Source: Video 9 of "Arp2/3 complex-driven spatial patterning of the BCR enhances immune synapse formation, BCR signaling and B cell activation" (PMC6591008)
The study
The authors film mouse B cells touching antigen-presenting cells or antibody-coated glass, and test what the Arp2/3 complex, which nucleates branched actin networks, does in actin organization, B cell receptor movement and signalling. They block it with the drug CK-666 or deplete it with Arp3 siRNA.

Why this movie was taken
It is the drug-treated half of a pair; the companion movie shows a cell given the inactive analog CK-689. An A20 mouse B-lymphoma cell expressing F-Tractin-GFP, a marker of filamentous actin (white), was pre-treated for 1 h with 100 µM CK-666 and put on glass coated with anti-IgG, which stands in for antigen. Filming began about 5 min later. Single panel: the cell-glass contact site by TIRF-SIM, one image per second for 1 min; clock in min:s. No scale bar in the frames.

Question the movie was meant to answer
How is actin arranged at the contact site, and how does it behave over one minute, in a cell treated with the Arp2/3 inhibitor?

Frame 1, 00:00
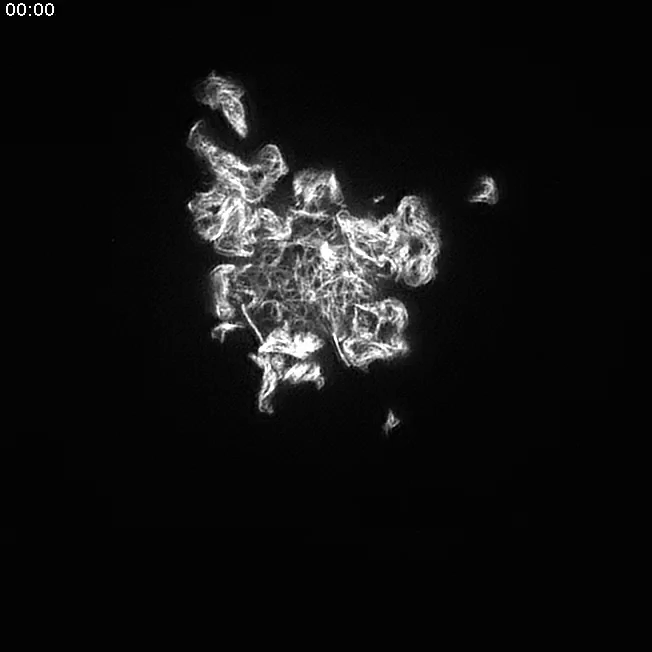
In this A20 B cell, the F-actin cortex is pressed against anti-IgG that its B cell receptors (BCRs) bind as if it were antigen. In B cells spreading on such surfaces, BCR signalling normally activates Arp2/3 through WAVE- and WASp-family proteins. Branched actin then pushes the membrane out as a broad, fairly even lamellipodial rim and flows inward, helping to gather BCR microclusters, while the centre becomes actin-poor. CK-666 holds Arp2/3 inactive, so the movie asks what the remaining machinery, such as formins, myosin and pre-existing filaments, can build and move.

About five minutes into contact, the cell has spread, but unevenly. F-Tractin marks separate lobes with deep gaps between them instead of a continuous peripheral ring, so protrusion is probably not coordinated around the edge. Many lobes contain curved, bundled filaments along their margins; some could be ruffles or blebs touching down. The centre still holds a loose mesh of fine filaments, and a few straight bundles run near its edge, consistent with linear actin that does not need Arp2/3. Isolated patches may connect to the cell above the thin TIRF layer. One still frame cannot show flow or turnover, and attributing this layout to the drug needs the CK-689 cell.

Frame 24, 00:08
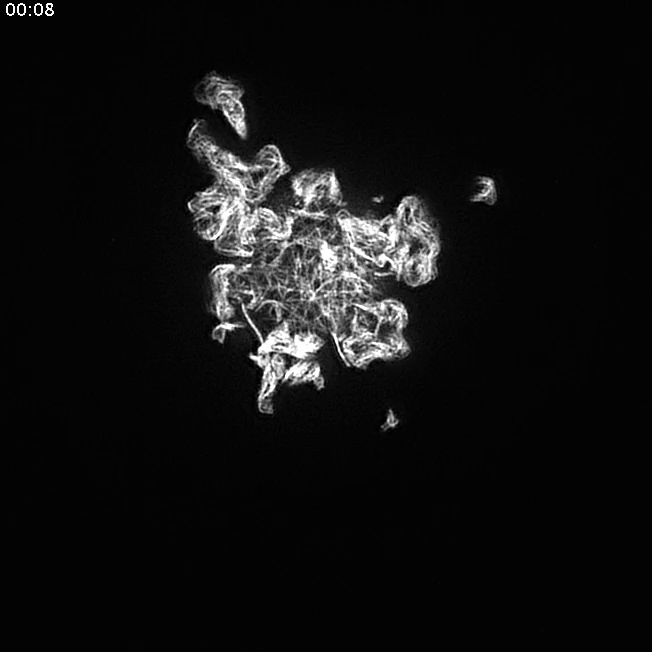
The cell holds its contact area almost fixed while actin in the middle makes small, local changes. Over eight seconds the lobes neither advance nor retract appreciably and the gaps between them stay open, which fits weak protrusion without Arp2/3-driven branching. A still outline does not prove still actin, since assembly at the edge could be balanced by inward flow, but the filaments inside the lobes also keep their places and show no shared inward drift.

In the central mesh, fine filaments shift a little from second to second, yet most of the pattern survives the eight seconds, so exchange is gradual. A curved bundle beside the centre, already present at 00:00, keeps its course. Crosslinkers may be holding together linear filaments that formins supplied, perhaps under myosin tension; none of these is imaged. Some of the finest flicker may come from SIM reconstruction. The straight bundles near the base of the lower lobes stay put, so they are probably more stable or better anchored than the mesh.

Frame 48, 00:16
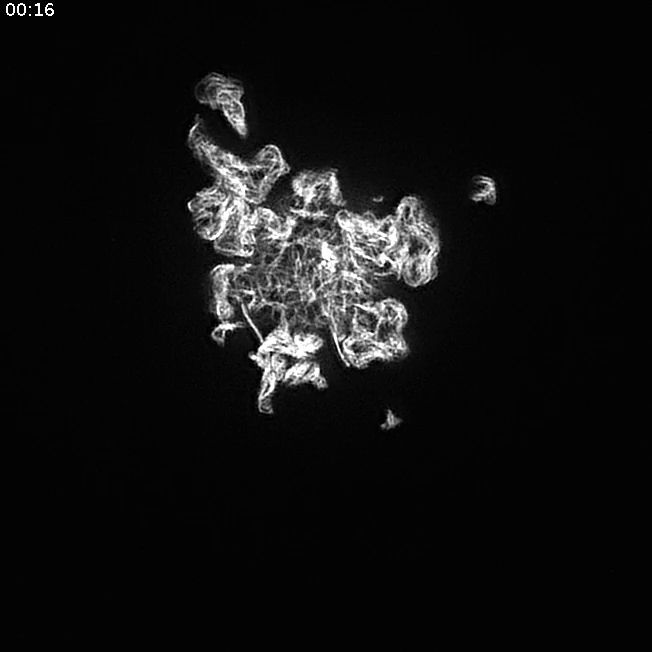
The cell keeps its lobed footprint while the central actin is remodelled strand by strand. The curved bundle beside the centre lasts through the interval: it is sharpest near 00:10, after which its inner arm, the one toward the centre, looks somewhat looser, while its outer arm hardly changes. Meanwhile a few filaments begin to link the crest of this bundle to the dense central patch. Filaments may be exchanging one partner for another by crosslinking or myosin pulling, or new linear filaments may be added; F-Tractin cannot separate these, or small shifts out of the TIRF layer.

A smaller arc above the lower lobes also keeps its crest, and by about 00:14 its descending leg meets the pointed inner edge of a lower lobe. The straight bundles beside it hold position, which supports their being better anchored. The dense central patch persists. Lobe margins and gaps barely move, and the mesh shows no shared inward drift. Remodelling under CK-666 thus looks local rather than organised into a flow that could carry BCR microclusters to the centre; receptors are not imaged here.

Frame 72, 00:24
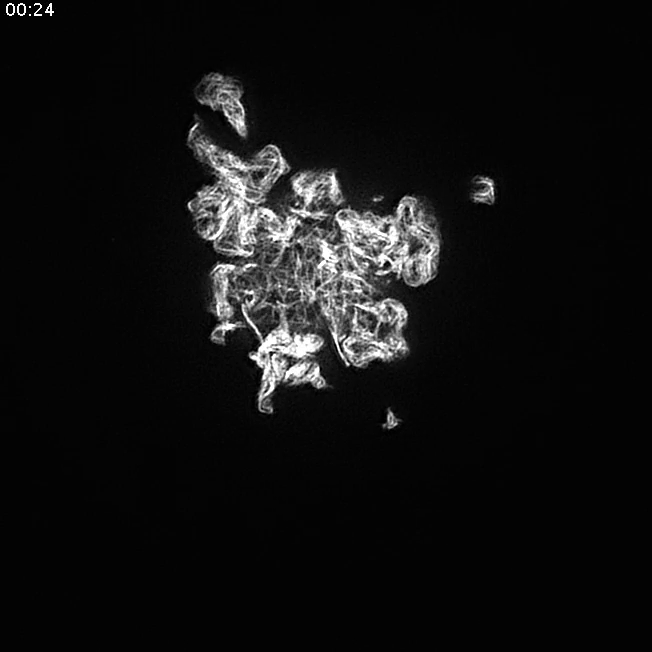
The cell keeps remodelling its actin in small local patches while the footprint stays put; eight more seconds bring no net spreading and no shared inward drift. The curved bundle beside the centre is still whole, and more filaments now join its crest to the dense central patch, which thins only slightly.

At the inner base of the large side lobe, a thin strand that was there from the start thickens at its free end around 00:20 and curves toward the lobe, half enclosing a small gap. Crosslinking or myosin pulling may be gathering filaments there, though a membrane fold touching down would look similar. A faint F-actin spot appears nearby by 00:24. Beside the tip of the straight lower bundle, an open hook of F-actin narrows toward a ring; the bundle and its tip do not move, so hook and bundle are probably separate structures.

Even the isolated patch farthest from the cell rearranges its filaments, which suggests living, probably connected protrusion rather than shed debris. With Arp2/3 inhibited, actin thus still assembles or reorganises, but without visible coordination across the contact.

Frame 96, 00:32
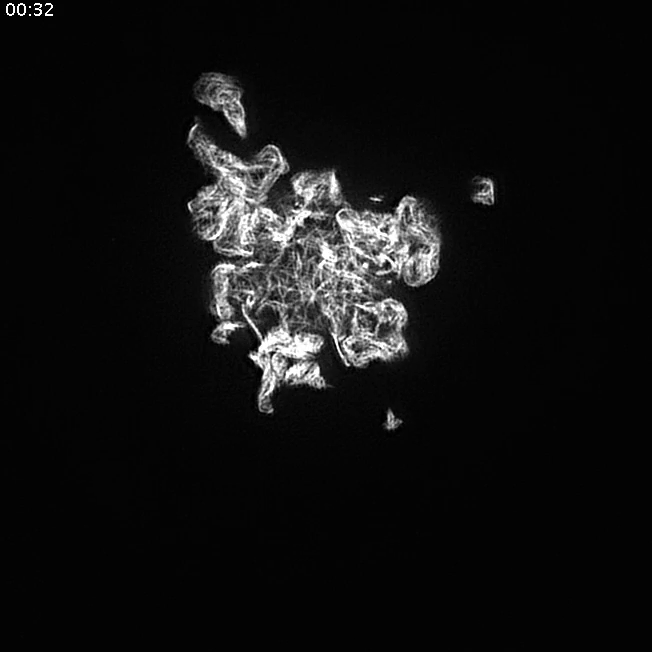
The cell continues to reshape its actin in separate places, most clearly where lobes join the central mesh, while the footprint holds. At the base of the small upper lobe, F-actin along the rim of the neighbouring lobe extends as a thick oblique band and from about 00:27 meets the bundle lying across the junction, whose far half stays in place. Filaments may be gathered there by myosin or crosslinkers, or new linear filaments may be added.

Filaments linking the dense central patch to the curved bundle now form a continuous oblique bundle, complete by about 00:28, while the inner arm of the curved bundle slowly fades. Filaments may be passing from one arm to the other, or one may be assembling as the other is lost.

At the inner base of the large side lobe, the hooked strand keeps its shape and two compact F-actin spots brighten beside it. These could be local assembly or tips of folds touching the glass. The ring beside the tip of the straight lower bundle closes by about 00:28 and then opens on one side, while the bundle itself stays anchored.

I still see no shared inward drift, consistent with local remodelling that continues without Arp2/3-driven coordination.

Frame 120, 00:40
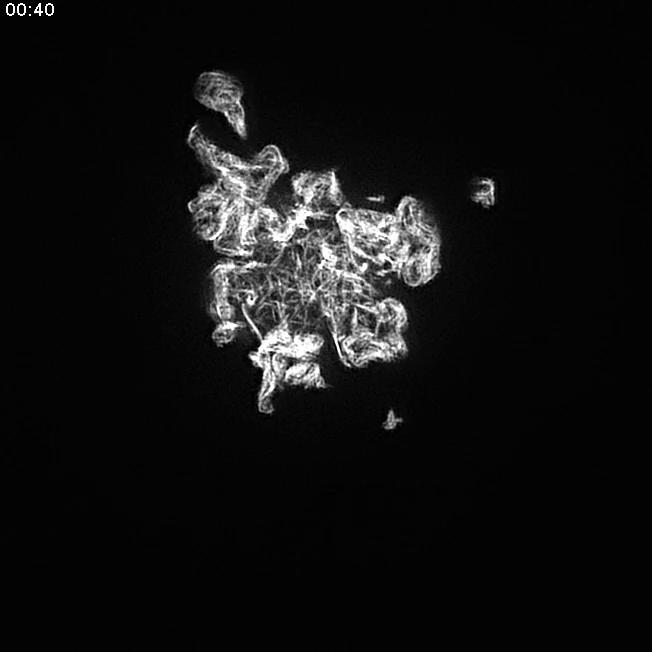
The cell keeps gathering F-actin at a few sites while its footprint holds. At the inner base of the large side lobe, the hooked strand breaks over several seconds into thick, separate pieces. The two F-actin spots beside it were there before this happened, so they are not its fragments; the larger one lengthens into a comma, while the smaller one flickers and dims. Local assembly, or folds tilting in and out of the TIRF layer, could explain the spots.

Beside the tip of the straight lower bundle, the ring thickens and its central hole shrinks. Filaments bend this way when myosin or crosslinkers draw them together, or when a growing filament meets an obstacle; the movie cannot say which. The neighbouring bundle stays anchored.

The oblique bundle from the dense central patch holds its course, while the inner arm of the older curved bundle continues to fade. At the base of the small upper lobe the thick band gains F-actin and begins to send a short point toward the mesh. A small flap beside the lower lobes fills in between its struts, a minor local gain of contact. These changes have no common direction, so the remaining machinery still appears to reshape actin locally, without a visible contact-wide flow.

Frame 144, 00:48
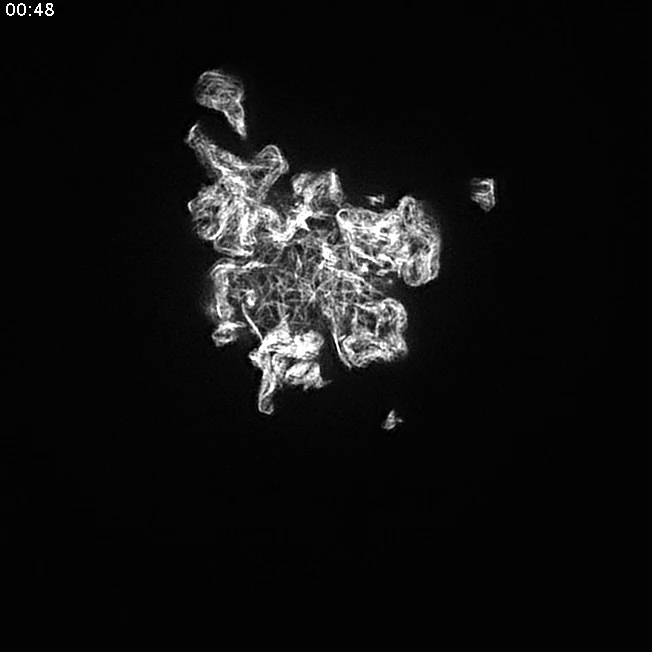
The cell keeps its new central bundle while its lobes hold their positions. The oblique bundle running from the dense central patch toward the gap between the large side lobe and the lobe below it stays continuous and becomes straighter, with bright beads along it. Crosslinking or myosin tension could maintain it, and formins could add filaments; F-Tractin shows only where the filaments are. The inner arm of the curved bundle it branches from is now faint.

At the inner base of the side lobe, the thick pieces rejoin into a more continuous strand, so their separation was brief, though movement in and out of the TIRF layer remains possible. The larger F-actin spot beside it stays bright. The ring beside the straight lower bundle fills into a compact cluster while the bundle stays anchored. At the base of the small upper lobe, the point from the thick band lengthens toward the mesh.

Faint F-actin also spreads just beyond the margin of the side lobe next to that straight bundle, perhaps a thin fold or small protrusion settling on the glass. Local gathering and dispersal thus continue side by side, still with no visible shared inward flow.

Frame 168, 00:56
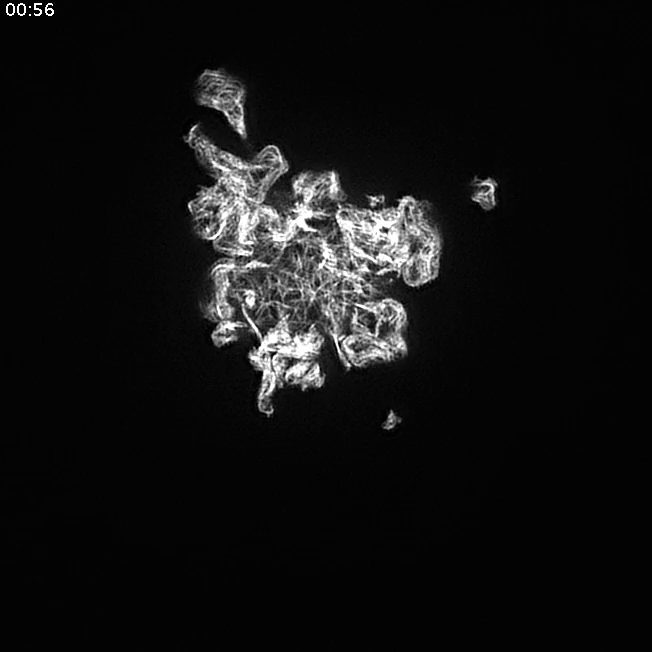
The cell keeps its oblique central bundle, again without shifting its footprint. The bundle leading from the dense central patch looks more beaded and is crossed by short filaments, but it remains continuous, so it has lasted nearly half a minute, much longer than the finest mesh filaments. Crosslinkers may stabilise it, and the beads may be points where filaments overlap.

The central edge of the lower lobes gains a second small peak by about 00:52, beside the one already pointing into the mesh. Filaments linking lobe and mesh may be under local tension, though new linear bundles would look similar. The point from the junction under the small upper lobe grows longer, while a short, filopodium-like spike at the outer edge of a lower lobe draws in.

The bundle beside the lowest side lobe keeps its inner part, but its outer part is dimmer and frayed, so it is less uniformly stable than it first looked. The narrow gap between it and the lobe margin was there from the start; the two are probably separate actin structures. The compact cluster beside the other straight bundle remains.

After nearly a minute under CK-666, actin still reorganises locally, but I see neither coordinated lobe advance nor a shared inward flow.

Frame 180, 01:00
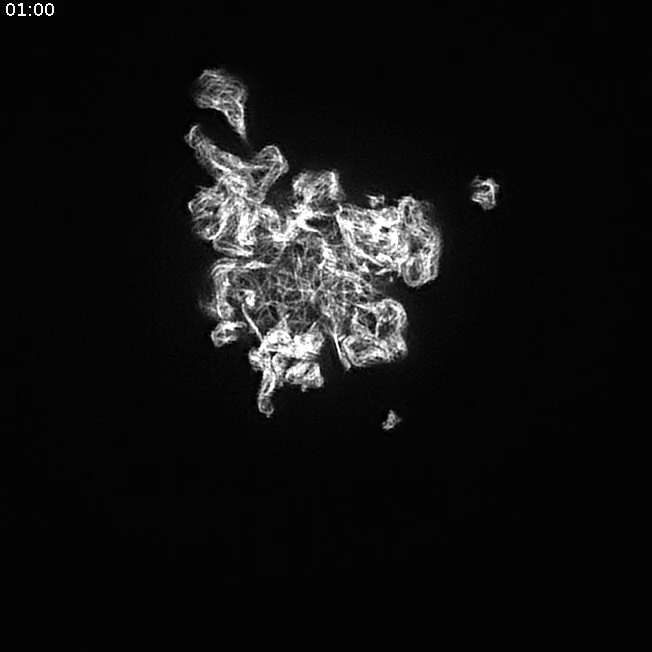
The cell ends the minute as it began, reworking actin at lobe bases over a nearly fixed footprint. At the central edge of the lowest lobes, the second small peak, already present at 00:56, grows taller toward the mesh. Filaments linking lobe and mesh may be under local tension, perhaps from myosin, though new linear bundles would look similar. The thick, spiky F-actin at the base of the small upper lobe keeps its shape, with its long point still reaching toward the mesh, and the strand along the inner side of the large side lobe stays continuous. The oblique central bundle also persists.

From the tapered tail of the large detached patch, a thin, faint strand becomes clearer and points toward the nearest lobe, which strengthens the case that the patch belongs to the cell.

The central mesh still changes slightly each second without a shared inward drift, and the straight lower bundles largely hold. Over one minute under CK-666, this cell thus remodels its actin as local bundling and dispersal, with no visible coordinated protrusion or centripetal flow. Whether Arp2/3 normally supplies that coordination here rests on the CK-689 comparison.

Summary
In a B cell on anti-IgG, BCR signalling normally recruits Arp2/3 to build branched actin that pushes out a broad rim and feeds inward flow. This CK-666-treated cell, filmed from about five minutes of contact, instead rests on separate F-actin lobes around a loose filament mesh, and the lobes and the gaps between them barely move from 00:00 to 01:00; only small flaps at the edge gain contact. Its actin still remodels, but slowly and locally. Fine mesh filaments exchange over seconds to tens of seconds. A curved bundle beside the centre slowly loses its inner arm, while an oblique bundle from its crest to the dense central patch is complete by about 00:28 and stays to 01:00. F-actin gathers at the base of the small upper lobe from about 00:27 and later sends a point toward the mesh, and the dense central patch thins. Formins, myosin, crosslinkers and severing proteins could sustain this, but none is imaged, and filaments may also leave the TIRF layer.

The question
The movie answers the descriptive question clearly for this one cell. F-actin forms lobes with curved filaments along their margins, a central mesh and a few straight bundles, with no continuous peripheral ring, and I find no shared inward flow. The CK-689 cell of the companion movie has a continuous spiky rim in which actin moves steadily inward. The same motion analysis puts any contact-wide flow here below roughly an eighth of that rim's speed, if the two share a magnification. A steady outline alone separates them poorly, because the control also spreads little in this minute; flow and rim turnover separate them. The control's central mesh also changes faster. This fits reports that Arp2/3 drives B cell spreading and retrograde flow [PMC10705906, PMC8318000], but cause still rests on more cells and Arp3 siRNA. In A20 cells also given ICAM-1, adding CK-666 enlarged formin-made arcs [PMC9142150]; no concentric arcs appear here, perhaps because of the surface or the pre-treatment.

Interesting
1. Beside the tip of one straight bundle, an open hook of F-actin closes into a ring (about 00:28) and fills into a compact cluster by 00:48, while the bundle and its tip stay still. Myosin or crosslinkers may be drawing the hook together. The shape change is clear, the cause a guess. Image myosin IIA, and add para-nitroblebbistatin or a formin inhibitor.

2. The large detached patch rearranges its filaments while its tail tapers, and near the end a faint strand reaches from the tail toward the nearest lobe (00:00–01:00). It may be the touching part of a protrusion joined to the cell above the TIRF layer. I am fairly sure of the tapering, moderately of the connection. Membrane labelling with lattice light-sheet imaging would show it.

3. F-actin at the base of the small upper lobe and in the oblique central bundle gathers and stays for about 30 s, longer than the finest mesh filaments. Such junctions may concentrate tension or adhesion. The persistence is clear, the explanation tentative. Traction force microscopy with labelled integrin and BCR could test it.

